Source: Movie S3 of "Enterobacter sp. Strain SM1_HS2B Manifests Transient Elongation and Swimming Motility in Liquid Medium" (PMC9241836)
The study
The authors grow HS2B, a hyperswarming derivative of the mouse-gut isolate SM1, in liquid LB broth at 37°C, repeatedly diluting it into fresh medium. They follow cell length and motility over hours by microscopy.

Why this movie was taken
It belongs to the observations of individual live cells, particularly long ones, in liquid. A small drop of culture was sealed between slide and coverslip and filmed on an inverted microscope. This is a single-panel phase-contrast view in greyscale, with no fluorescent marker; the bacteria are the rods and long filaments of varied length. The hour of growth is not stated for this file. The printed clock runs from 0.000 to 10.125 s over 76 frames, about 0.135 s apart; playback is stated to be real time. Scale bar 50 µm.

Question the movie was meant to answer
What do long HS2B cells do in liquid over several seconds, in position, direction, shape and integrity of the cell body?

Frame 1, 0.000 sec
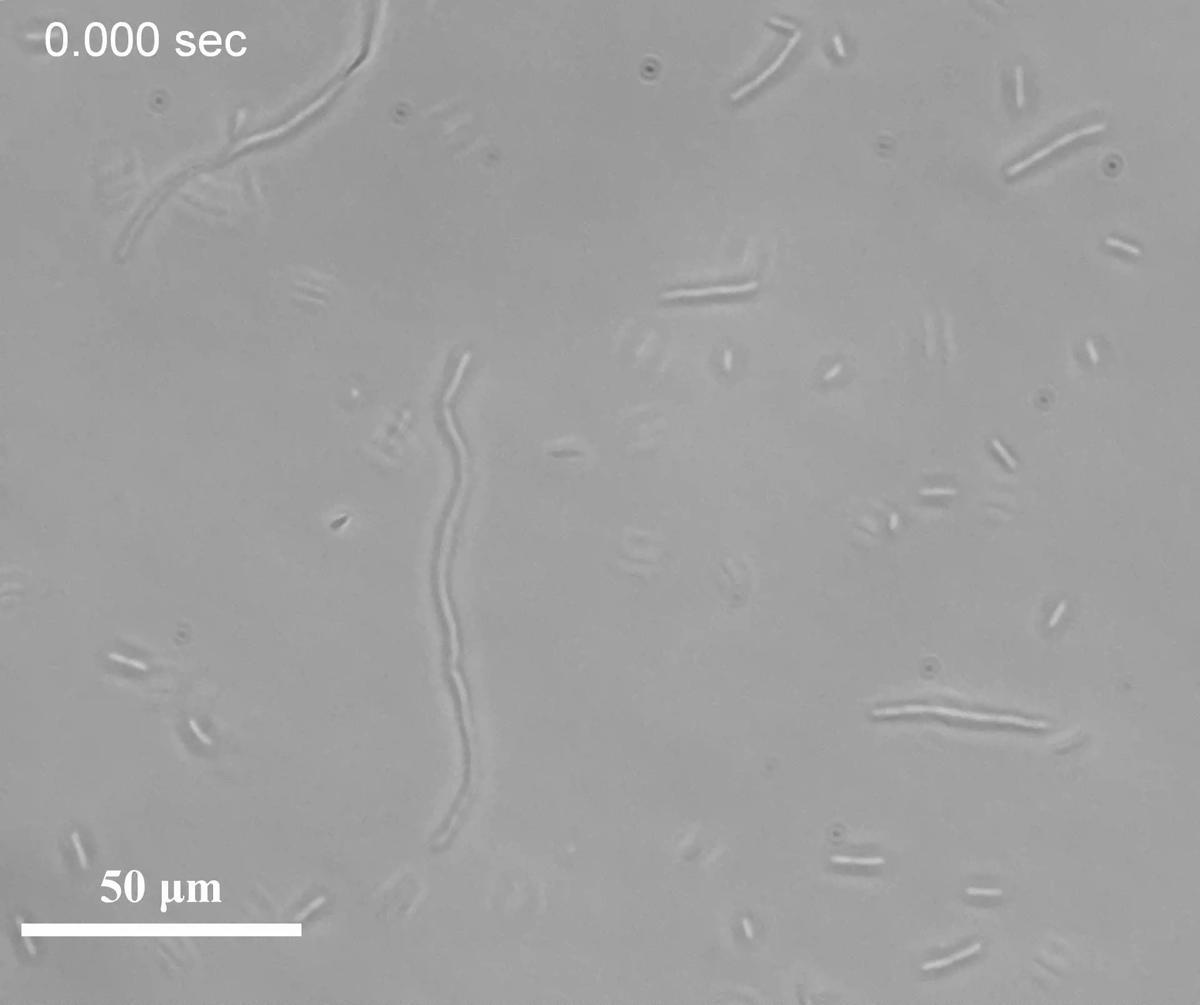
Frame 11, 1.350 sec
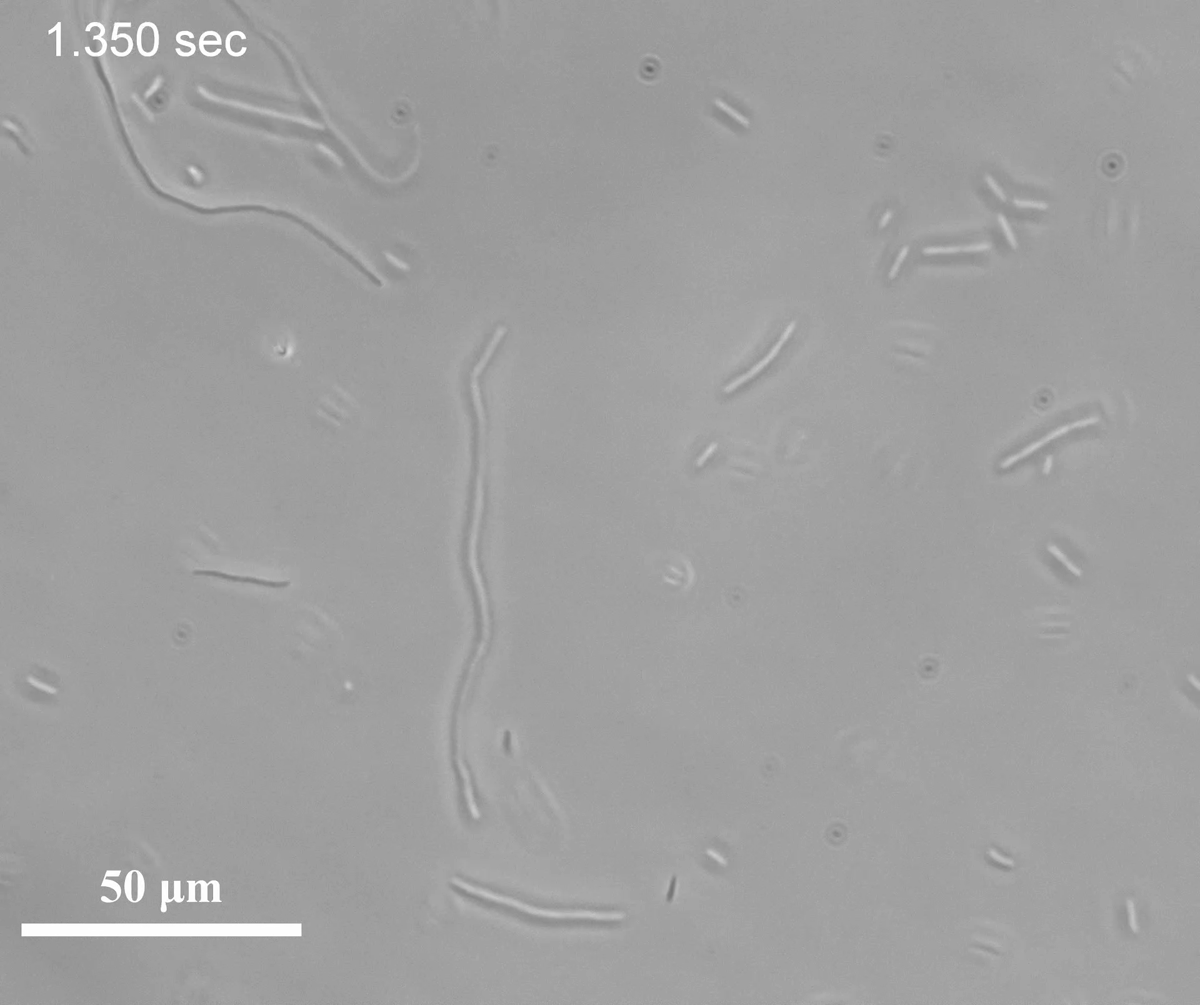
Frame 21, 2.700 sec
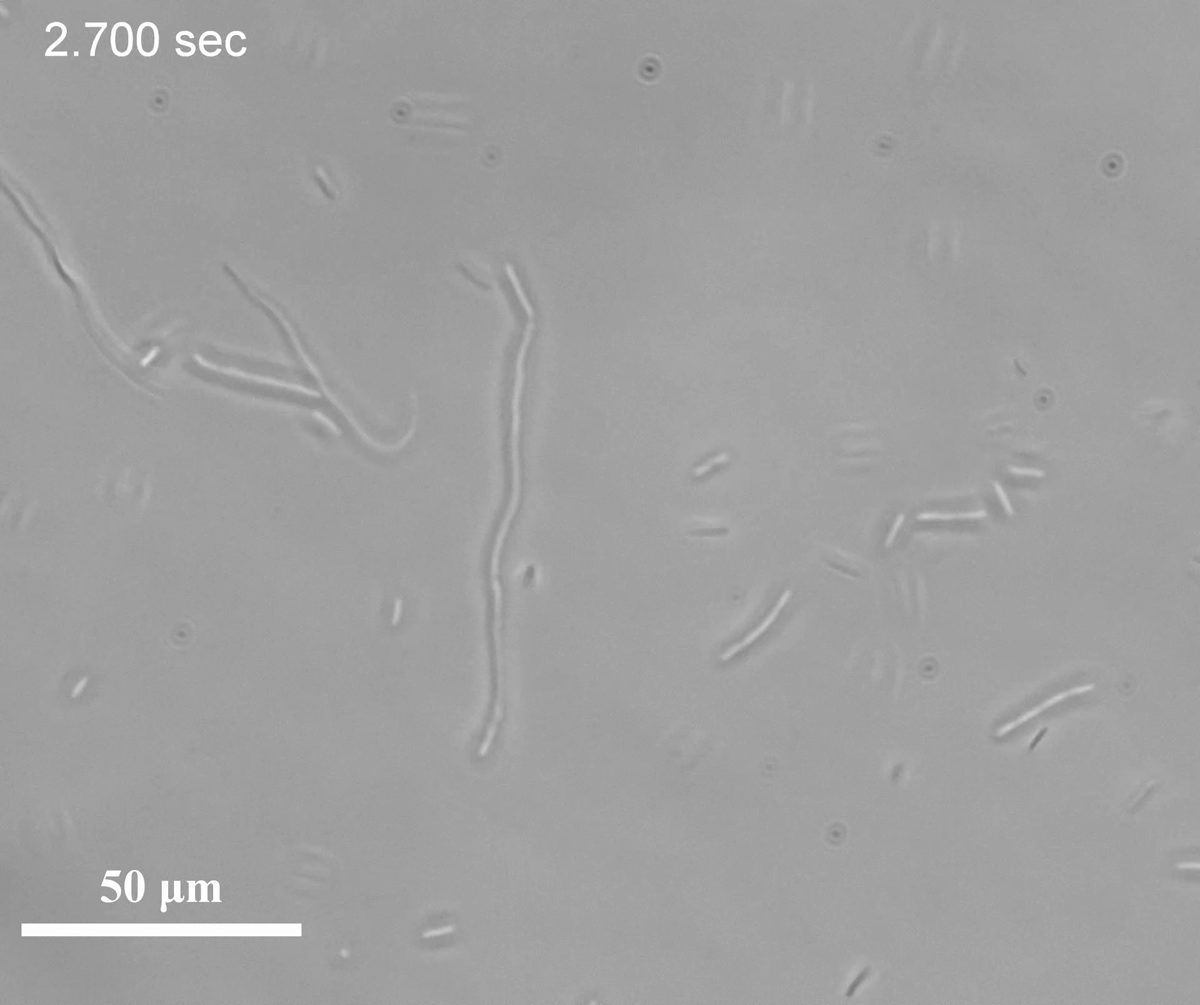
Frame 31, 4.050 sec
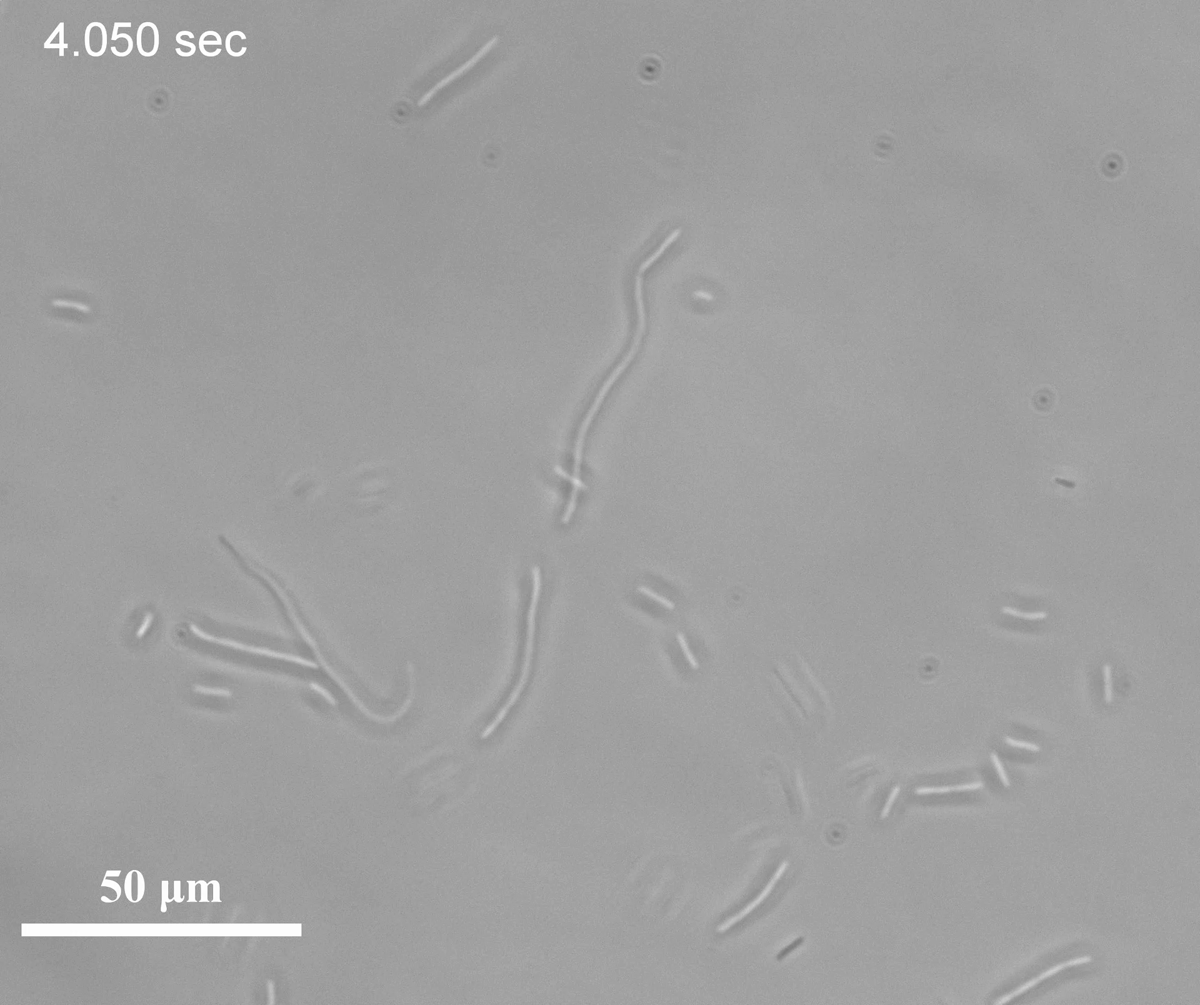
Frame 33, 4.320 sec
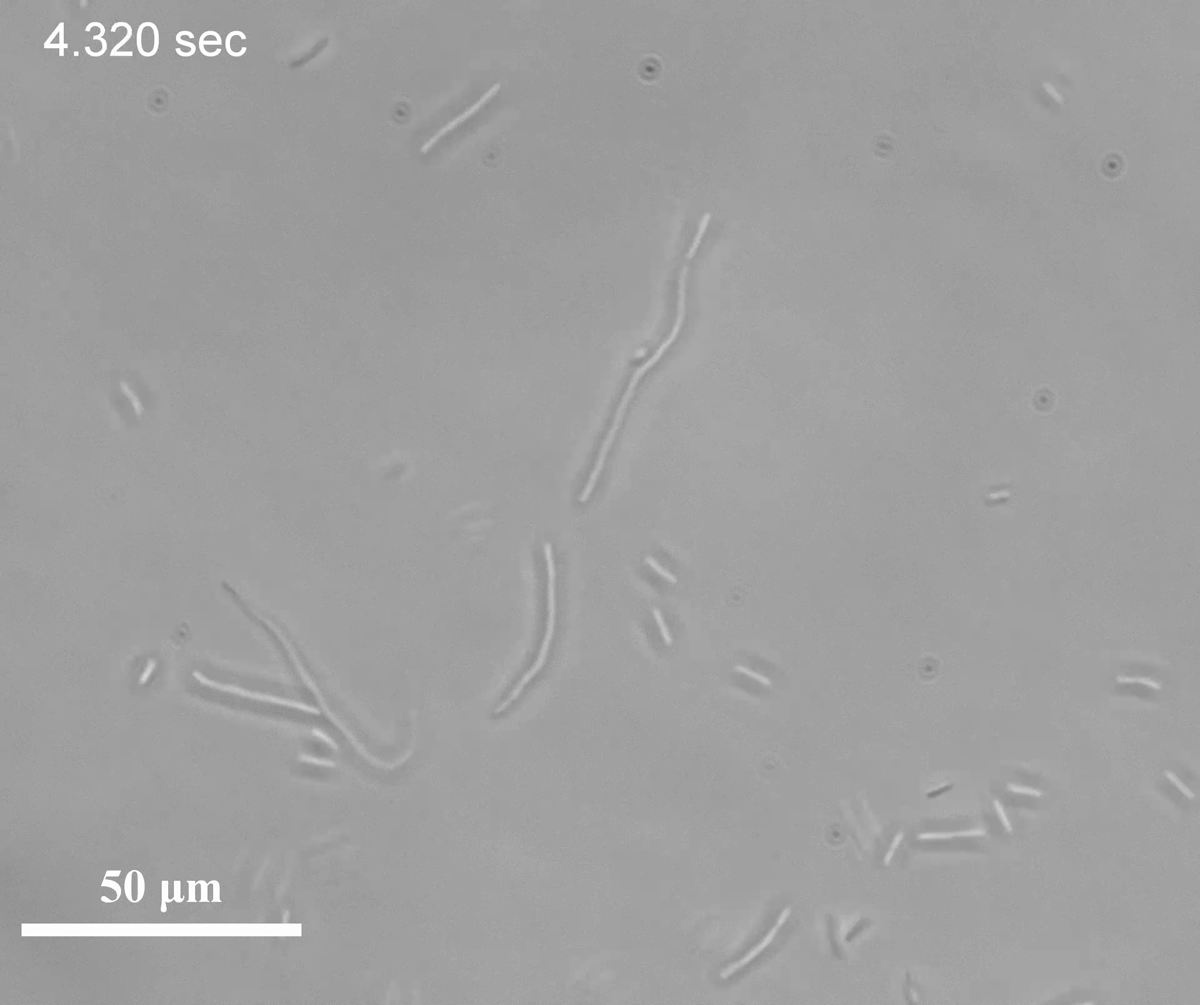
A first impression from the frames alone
A swimming filament parts about 2:1 at an existing notch, after its two bodies had already been rolling out of step. Seen: the notch is present from frame 1. The front roughly 58 µm rolls as one bent body while the rear roughly 32 µm swings out of step. A hinge opens by about 2.97 s and a gap by 3.105 s. The ends then slide past each other (clear in frame 28), and two intact swimmers leave. Known: in enteric bacteria, septum closure and outer-wall splitting are separate steps, so sisters can stay joined by a thin link. Inference: the link acted as a swivel, and flagellar thrust plus mismatched rolling may have completed the separation. Each half needs torque balance between its body and its own flagella, so two bent bodies rolling at different rates would twist and flex the link on every turn. Swimming would then help finish division, and the site is clearly off-centre.

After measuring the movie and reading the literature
Joined bacterial halves roll independently before parting
In one 91-micrometre swimming bacterium, the front and rear parts were already rolling out of step about a thin joint during the roughly 2.8 seconds before a gap opened there; why the joint then broke is not known.

What cannot be tested here comes first: the movie has no membrane or cytoplasm marker and no paralysed control, so neither the nature of the joint nor the cause of the break is shown. It is one event.

A 91 µm Enterobacter filament swims up the field and at about 3 s becomes two swimmers, as the source paper reports in Fig 4. Were the two parts already moving separately while joined?

In this 1 of 1 filament, yes. A bent rigid rod rolling about its axis has a projected shape built from two components. The whole filament fails this test (6.2° left over); cut into two rods it passes (1.4°). The best cut, from shape alone, is 57.0 µm from the leading tip (56.75-57.5). A dim notch lies at 57.5 µm, and there the cell later parts, into 57.4 and 33.0 µm.

Within each part one half predicts the other (R² about 0.9). Across the notch, front does not predict rear (-0.30, as for shuffled frames and as after parting). The notch near the leading kink is rigid (0.99). In S1 and S4, 7 of 7 traced long cells remain predictable (0.62-0.99), though two of them weakly.

Before the gap the front advanced about 118° and the rear about 145° per frame; afterwards 123° and 141°. If steady, this turns the parts past each other by more than a turn, which a continuous wall could hardly allow. That step is inference, and some measurements count against a simple free swivel: accumulated slip is 488° or 176° depending on the phase estimate, control phases wander by over 100°, and most slip came before frame 12.

Did swimming finish the division? Open. Roll was not clearly altered by the break, which gives no support to winding-up of the link but does not show that no torque passed. The rear slowed from 44 to 33-36 µm/s once free while the front kept 42-44, so the front may have been towing it; this rests on few frames.

Roll rates may be aliased at 7.4 frames/s. The loss of locking does not depend on the rates.

The paper calls elongated cells rigid-body rollers and, in the passages read, does not mention slip before division. The nearest case is Caulobacter, where the swarmer half spins about the link seconds before separating. What is left as new is one case in a freely swimming giant filament with both parts motile: a new case of a known kind.

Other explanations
1. One rigid body in changing projection. Against: whole filament leaves 6.2° after two components, each part alone fits, and 7 of 7 other long cells stay predictable. Under 3%.

2. Hinge that bends, and twists back and forth by less than a turn, with a continuous wall. Bending alone cannot explain it, because each part's mean angle was removed. Limited twist is favoured by the 176° estimate and the slow slip in frames 12-22, and disfavoured by the rate difference with narrow jackknife range. About 15%.

3. Twist spread along a soft body. Against: cut confined to 56.75-57.5 µm and both sides internally locked. About 2%.

4. Two cells stuck or swimming in tandem, not sisters. Same kinematics. Against: continuous outline and axes within about 9° of each other through frame 21. Not excluded, about 10%.

5. Tracing or crossing-cell artefact. Against: positive controls pass on the same frames. Under 3%.

6. Towing or shear pulled the joint apart. For: rear slower once free. Speeds after parting rest on 6-7 frames, one at the focus step; the paper reports 49 and 45 µm/s right after division. Open.

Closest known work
PMC9568603 (opened by keyword passages), nearest: in Caulobacter on beads the predivisional link is stiff, then a few seconds before separation the swarmer half spins about its long axis while still joined to the non-rotating stalked half; a liquid-like bridge is favoured over an over-twisted link. Same: a division joint that lets one part roll against the other seconds before parting. Left as new: one case in a freely swimming, giant enteric filament in which both parts roll and both swim after parting.

PMC5607218 (opened by keyword): Caulobacter FtsEX, chained cells with skinny connections (abstract); no rotation in the passage returned.

PMC12132463 (not opened; abstract): Myxococcus outer membrane parts after complete wall fission, so a membrane-only link is plausible.

PMC9241836 (source, opened): the division itself.

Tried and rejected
Swivel at the 10 µm notch: no, locked at 0.99. Change of slip at the gap: 27±5 against 16±7°/frame, not separable. 'Equal speed while joined means no pull on the link' was dropped: joined parts must share a speed, and the rear slowed afterwards. 'More than a full turn' was narrowed: 488° or 176° depending on the phase estimate. First tracing filter ran into the halo in frames 1 and 6 and was replaced. First control run gave no output, rerun in a check. Opposite sense of rear roll gives no locking either. Template tracking of the stuck group fails from frame 35.

